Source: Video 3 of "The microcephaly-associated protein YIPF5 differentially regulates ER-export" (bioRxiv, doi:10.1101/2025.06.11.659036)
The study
The authors remove or deplete YIPF5, a small membrane protein of the endoplasmic reticulum (ER) and early secretory pathway, in cultured cells and in embryonic mouse brain, and test what it does in the export of proteins from the ER. Mutations in YIPF5 cause a syndrome with microcephaly, epilepsy and diabetes.

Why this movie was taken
It is part of the characterisation of SURF4, a receptor that carries certain cargo proteins from the ER towards the Golgi, in cells without YIPF5. The cells are live human MCF10A YIPF5-knockout cells stably expressing GFP-SURF4 (green) and transiently expressing Rab1b-mCherry (red). Rab1b is a small GTPase that regulates ER-to-Golgi traffic. Yellow means that both signals overlap. There is one panel, labelled YIPF5-KO, with no wild-type cell for comparison. Airyscan super-resolution imaging, one frame every 1.85 s; the printed clock runs from 0 to about 1 min 48 s. Scale bar 2 µm. No nuclear, ER or Golgi marker is shown.

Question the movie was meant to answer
Where are SURF4 and Rab1b in these cells, what shapes do the labelled structures have, how do they behave over time, and how do the two signals relate to each other?

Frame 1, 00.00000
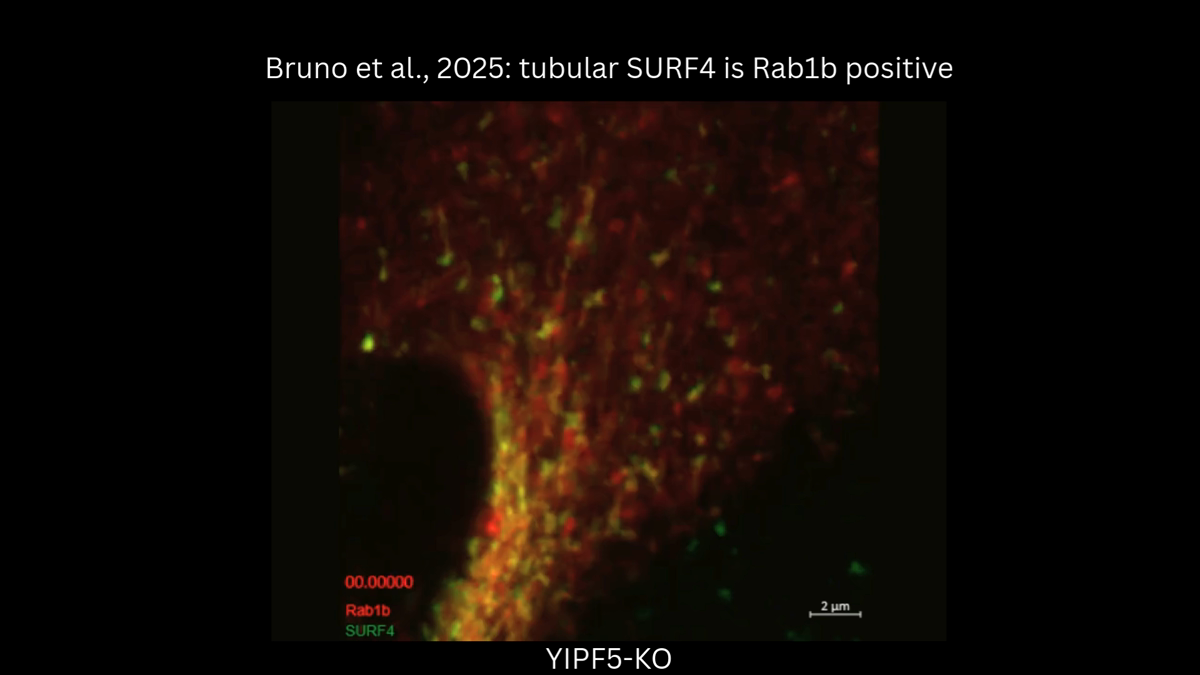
The early secretory pathway of a YIPF5-knockout epithelial cell is on view here, where cargo leaves the ER at exit sites and passes through ER-Golgi intermediate carriers to the Golgi. In other work, SURF4 binds selected cargo in the ER lumen, helps load it for export and is then retrieved by COPI vesicles; active GTP-bound Rab1b sits on these membranes and recruits tethers and GBF1, which supports COPI assembly. SURF4 has also been found on long tubular intermediate carriers bearing Rab1. The movie asks whether SURF4 and Rab1b share such membranes without YIPF5, and how they move.

At the start, the two proteins concentrate together in a dense band of short strands and puncta hugging a smooth-edged, unlabelled region, probably the nucleus, so the band is probably Golgi and intermediate compartment. Farther out, SURF4 occupies scattered puncta and a few thin processes one to two micrometres long, several carrying Rab1b. Overlap is partial: some puncta are mainly SURF4, others mainly Rab1b, over a diffuse Rab1b haze that may include its cytosolic pool. SURF4 puncta beyond the cell's edge, lacking Rab1b, probably belong to a neighbour that was not transfected. One frame cannot show movement, nor, without wild-type cells, what YIPF5 loss changed.

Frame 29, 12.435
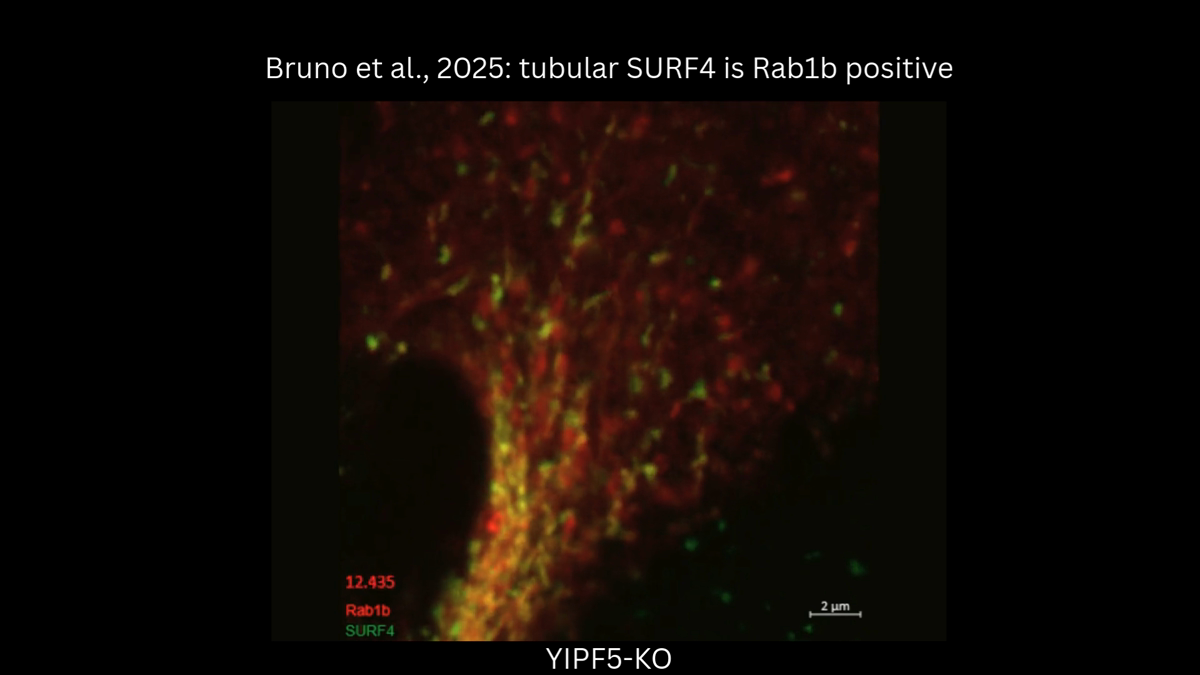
SURF4 membranes extend, retract and shed thin processes within seconds, while many of the bodies they arise from barely move. At the start, one peripheral SURF4 punctum already holds a process about 2 µm long that ends in a Rab1b-rich tip. Its middle is lost between about 1 and 3 s, the base draws in to a compact body, and the Rab1b-rich tip stays behind as a separate piece, as expected of scission, though a bridge too thin to see could remain. A neighbouring punctum carrying both proteins stretches by about 2 s toward an existing Rab1b-bearing line, then withdraws by about 10 s. Beside the nucleus, a bright SURF4 punctum grows a tail toward a fainter neighbour around 4–8 s, and by 12 s two separate puncta remain. Another SURF4 body becomes three-armed by about 9–10 s.

The anchored puncta are probably ER exit sites or adjoining intermediate compartment, with motors pulling tubules along microtubules, though neither is labelled. Rab1b lies on most SURF4 bodies and processes here, but in very unequal amounts. The juxtanuclear band keeps its overall arrangement, and net cargo flow cannot be read here.

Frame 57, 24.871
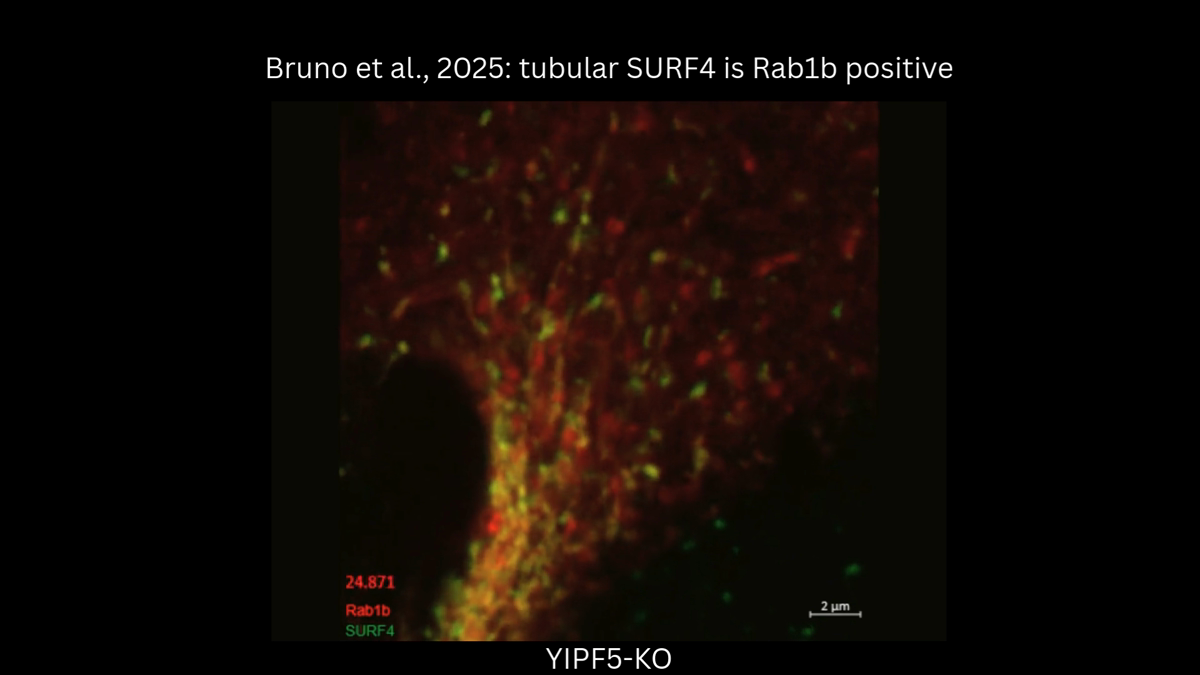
SURF4 and Rab1b membranes keep changing shape while many stay anchored, and Rab1b also marks mobile elements with little SURF4. One Rab1b-rich rod in the periphery swings round and shifts about a micrometre between roughly 14 and 18 s, then stays near its new place; a second Rab1b body lengthens into a rod after about 23 s. The first suggests a brief motor-driven run. These may be intermediate carriers low in SURF4, or Rab1b on other membranes, perhaps aided by overexpression.

SURF4 and Rab1b can also favour different parts of what looks like one tubule: above the juxtanuclear band, a SURF4-rich segment appears joined to a curved, Rab1b-rich extension throughout this interval. Nearby, a SURF4 chain condenses into rounder puncta along a persistent thin Rab1b process several micrometres long.

The three-armed SURF4 body sheds an arm. At about 15 s a gap opens between the body and its outer arm, which becomes a separate piece carrying both proteins and drifts about half a micrometre away by 25 s, while the body draws in to a short rod. This is a good candidate for scission of a carrier from an anchored site. The pair beside the nucleus remains separate.

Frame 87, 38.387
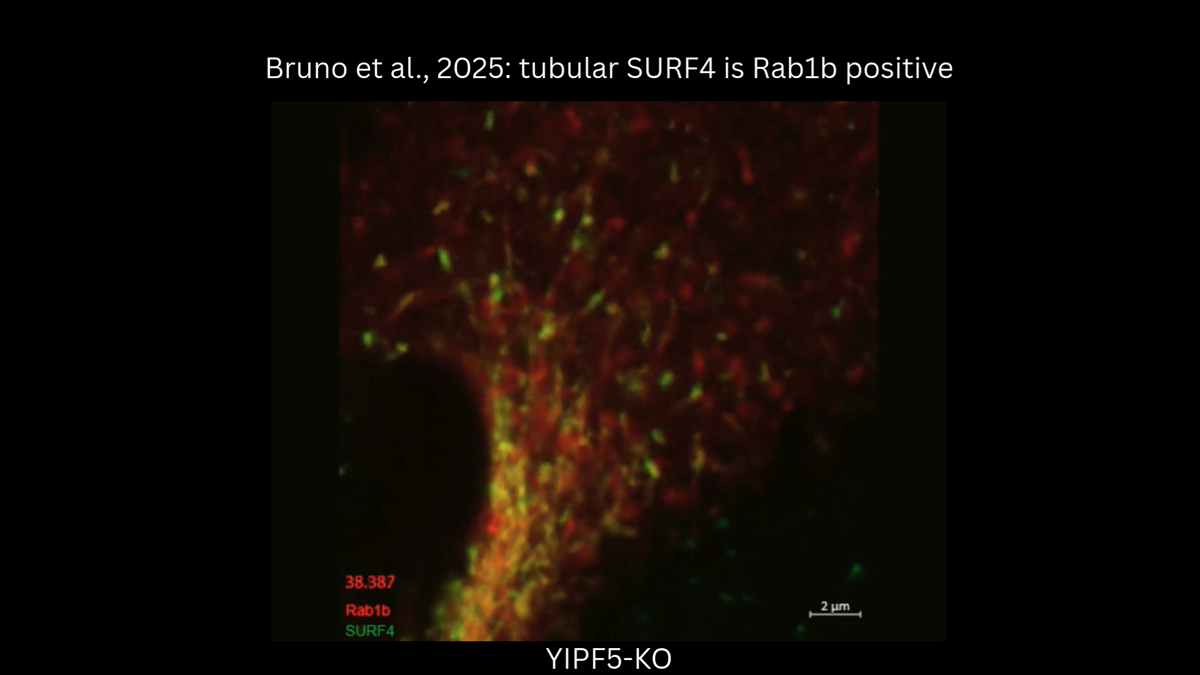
Thin Rab1b-rich tubules lengthen and persist beside stationary SURF4 bodies, so the two proteins keep favouring different parts of these membranes. In the periphery, the Rab1b-rich member of two short parallel rods lengthens from about 29 s into a thin process over 1 µm long; its SURF4-rich neighbour stays short. The process was already rich in Rab1b before it grew, so the movie does not show Rab1b being recruited to a growing SURF4 tubule. Nearby, the SURF4 body that shed an arm keeps a faint curved Rab1b-bearing tail throughout this interval. Such tails last many seconds, so they are not momentary flickers. SURF4 may be held back in the body; dim SURF4 in a thin tube would look similar.

The curved Rab1b extension persists, but from about 34 s its head is a compact punctum carrying both proteins, set apart from the SURF4 rod by a narrow gap. This suggests scission or a bridge too faint to see. The Rab1b rod that swung round earlier holds its place and trails a short tail, while the second Rab1b rod folds up, spreads again and dims. The juxtanuclear band remains in place, so the visible turnover is mostly local.

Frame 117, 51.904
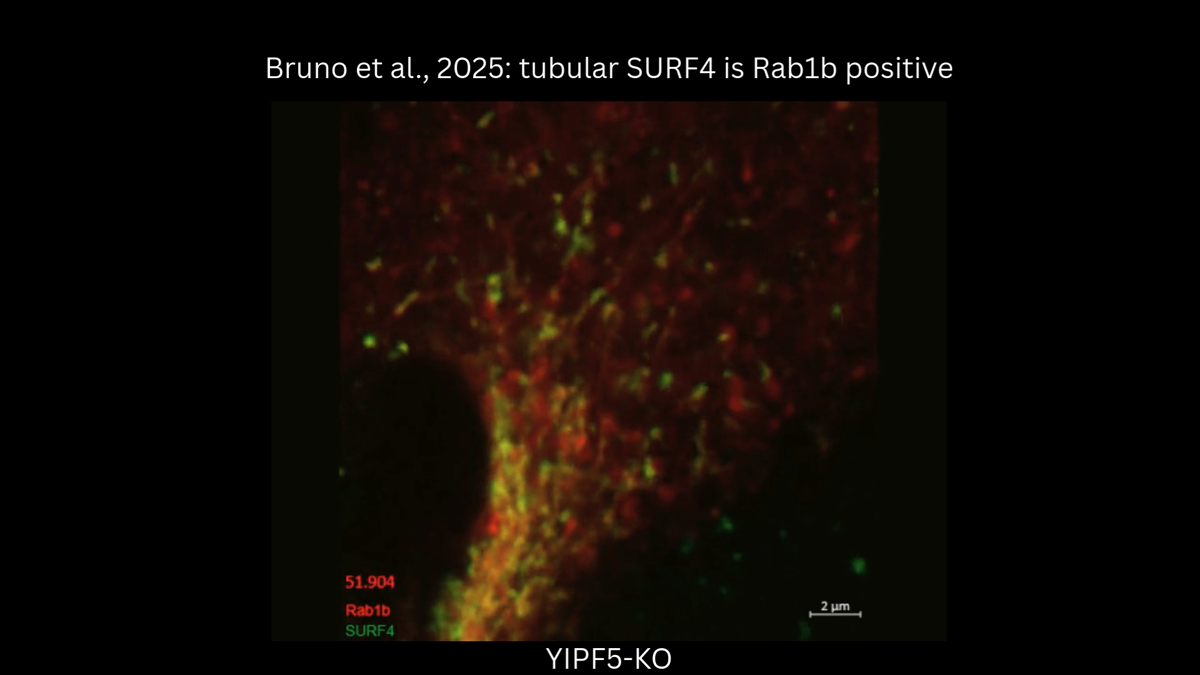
SURF4 bodies keep reshaping around nearly fixed positions, and neighbouring SURF4 and Rab1b segments can regain apparent contact. Above the juxtanuclear band, the SURF4 rod lengthens and arches from about 43 s until its tip comes up against the head of the curved Rab1b-bearing process around 45–50 s. By 52 s its brighter part has drawn back, a thin tail remains, and a narrow gap reappears. This weakens my earlier suggestion of scission: a thin bridge that fades, or repeated touching, fits as well.

Farther out, one of a pair of anchored SURF4 puncta stretches into a short rod by about 45 s, and by 51–52 s a small punctum lies apart from the main body. This could be a carrier budding off or a tubule beading. A long, faint Rab1b line several micrometres long runs nearly straight toward the periphery, probably following a microtubule. Another bright SURF4 rod, on the far side of the band's upper end, swings round within a second at about 48 s and then thins into a dim process by 51 s, so it appears to stretch out or leave focus after a long quiet spell. Rab1b-rich bodies with little SURF4 remain, so sharing is still partial.

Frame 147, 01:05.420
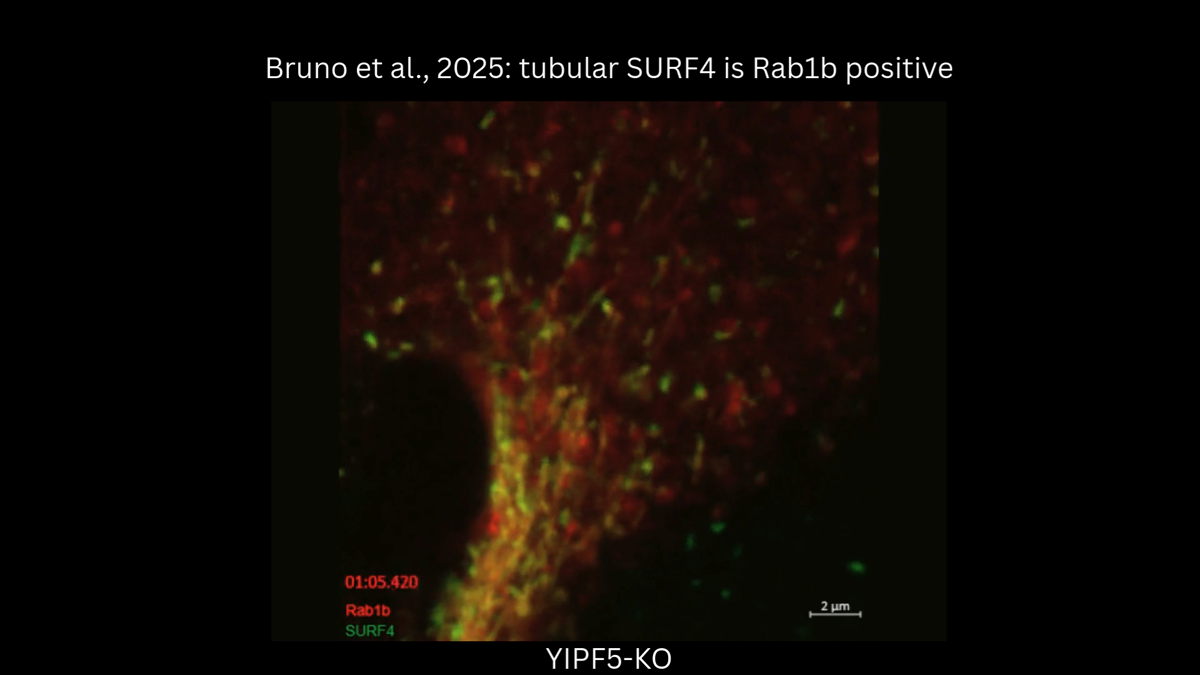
SURF4 membranes move in both directions between compact and stretched shapes, so tubules look like a reversible state of these carriers. Above the juxtanuclear band, the head of the curved process gathers into a bright punctum carrying both proteins by about 59–61 s, while its tail fades. The adjacent SURF4 rod instead thins into a straight process about 2 µm long. They now lie side by side, which fits repeated contact between neighbours, although transfer of membrane remains possible.

Farther out, an irregular SURF4 body narrows and lines up with the puncta beyond it, forming a nearly continuous strand about 3 µm long by 63–65 s, with Rab1b along part of it. Probably a motor draws membrane along a microtubule; separate carriers aligned on one track would look similar. The bright punctum beside it barely moves, as expected of an anchored site.

A peripheral Rab1b-rich body with little SURF4 lengthens, reorients by 57 s and then dims, perhaps leaving focus. The juxtanuclear band persists.

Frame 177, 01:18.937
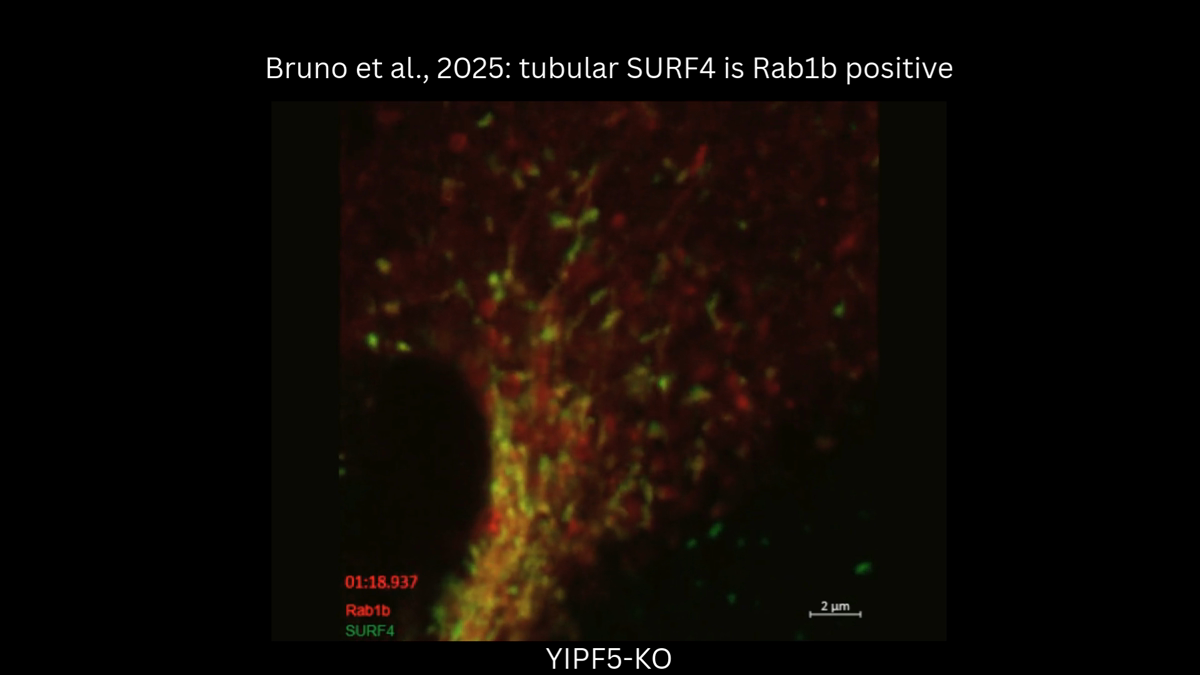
A SURF4 body that had stayed compact for over twenty seconds suddenly leaves its site, showing that anchored bodies can be mobilised whole. At about 68 s this bright punctum, near the cell's edge beside the band, moves about 1 µm toward the edge and within two seconds is drawn out into a SURF4 tubule about 1.5 µm long that also carries Rab1b. The tubule keeps its length for about 8 s, then begins to break up or shorten by 79 s. A motor pulling on the body is the likely cause.

Above the juxtanuclear band, the straight process thins as its head touches the neighbouring punctum around 70 s, and by about 72 s it has parted: a short rod remains above and a fainter remnant below. Scission fits, as does a bridge too thin to see.

Farther out, the strand's SURF4-rich segment lines up with a beaded, Rab1b-rich line running down to the band. The anchored punctum beside it elongates sideways and nearly touches it by 77–79 s. In the periphery, two separate SURF4 bodies become joined within about a second near 78 s, forming one curved process.

A Rab1b-rich rod with little SURF4 runs inward about 1.5 µm between 77 and 79 s, near 0.8 µm/s, which is consistent with dynein.

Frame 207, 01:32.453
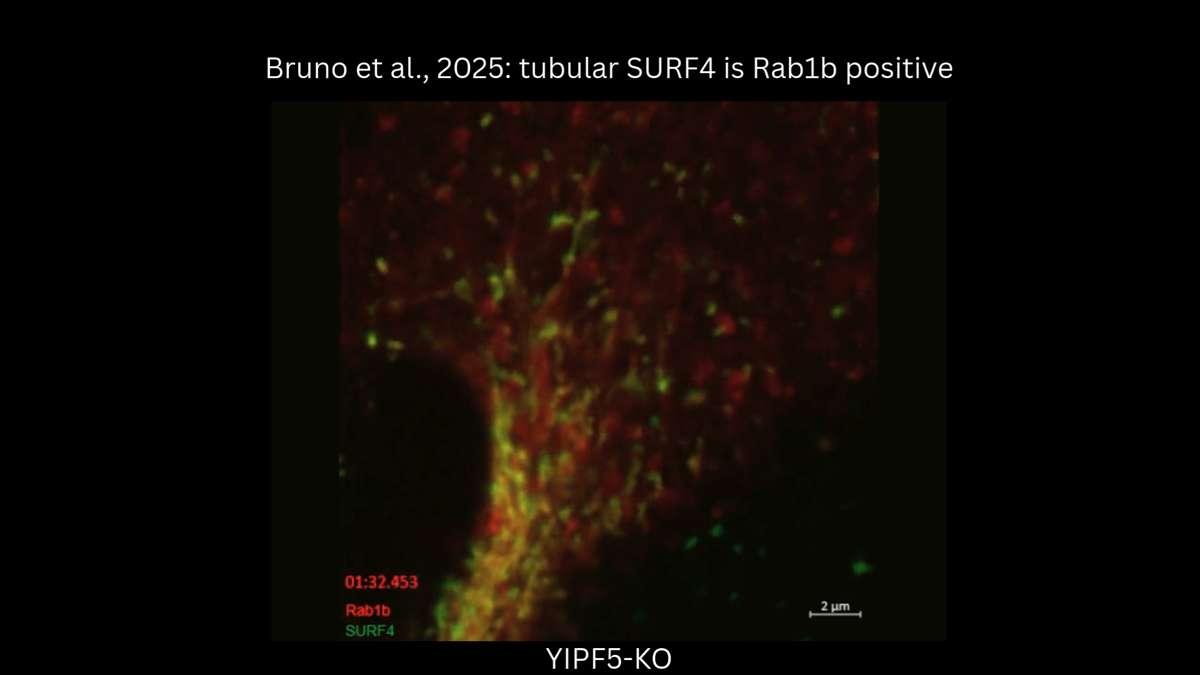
Rab1b carriers can travel in both directions, so the inward run noted earlier was not a committed delivery to the Golgi. The Rab1b-rich rod, still with little SURF4, shifts inward until about 81 s, pauses for about 2 s, then runs back along nearly the same path, over 2 µm in under 3 s. It pauses again from about 86 to 88 s and then leaves across the edge of the imaged field by about 90 s. Averaged over each run it moves at about 0.8 µm/s both ways, which suggests opposing motors, probably dynein and a kinesin, on one microtubule.

The SURF4 strand and the anchored body beside it come into fullest apparent contact at about 86–89 s, and the bridge weakens again by 90 s. By 90–92 s the strand's lower end gathers into a punctum abutting the Rab1b line toward the band. This favours one tubule with unevenly distributed proteins, although a shared track remains possible.

In the periphery, the curved process holds until about 84 s, then comes apart into two SURF4 bodies on either side of a Rab1b-rich body. Since it had formed by two bodies joining, this looks like reversible contact, though brief fusion and scission would look the same. The juxtanuclear band keeps its arrangement.

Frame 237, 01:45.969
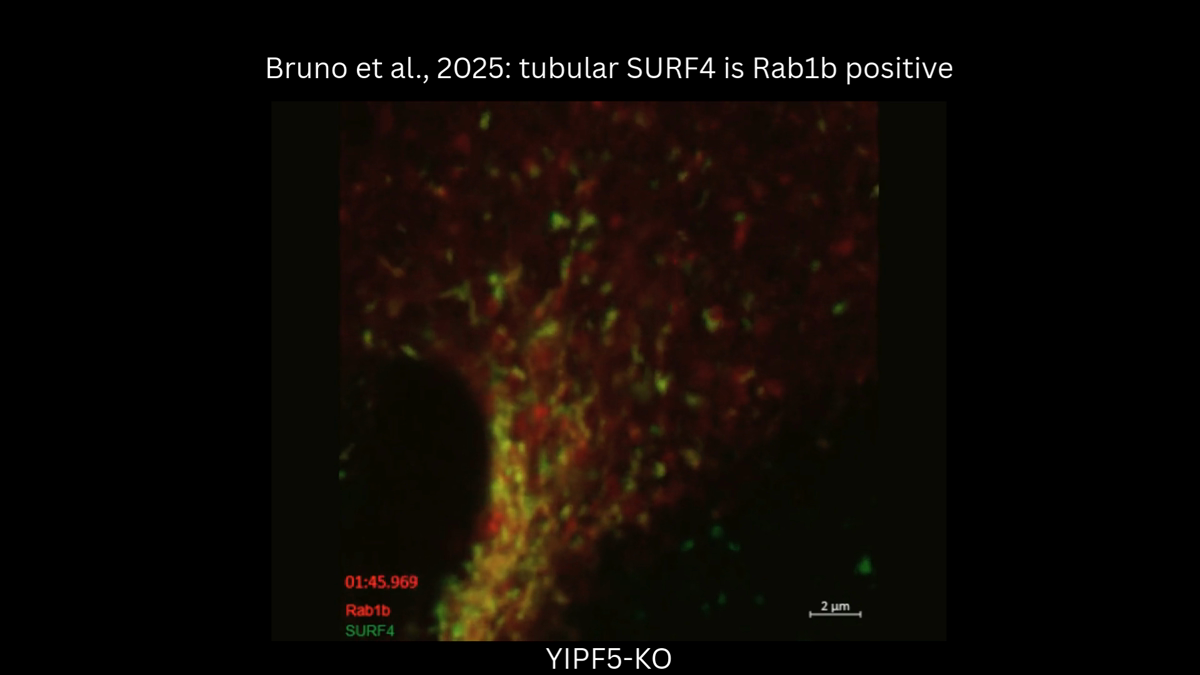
SURF4 tubules can part from their anchored bodies while keeping their link with Rab1b membrane. The long strand loses most of its bridge at its outer end between about 97 and 102 s. The two anchored bodies there stay in place as compact puncta, while the inner SURF4 segment merges smoothly into the Rab1b-rich line toward the juxtanuclear band. This strengthens the case for one tubule with unevenly distributed proteins and fits scission from a stable site, although earlier gaps here were reversible.

In the periphery, the two SURF4 bodies left by the curved process join again at about 97–99 s and wrap one side of the Rab1b-rich body between them as a crescent. By 103–106 s the whole is smaller, and Rab1b has become about as strong in the SURF4 crescent as in the core. Tethering followed by fusion would fit, as would a curled tubule or simple overlap.

Farther out, a Rab1b rod about 1 µm long slides outward by about 1.4 µm, mostly within a second near 98 s, and stops against a SURF4 punctum, where it stays. This looks like a carrier docking at an anchored site, although one case could be chance. The band persists; without wild-type cells, none of this can be assigned to YIPF5 loss.

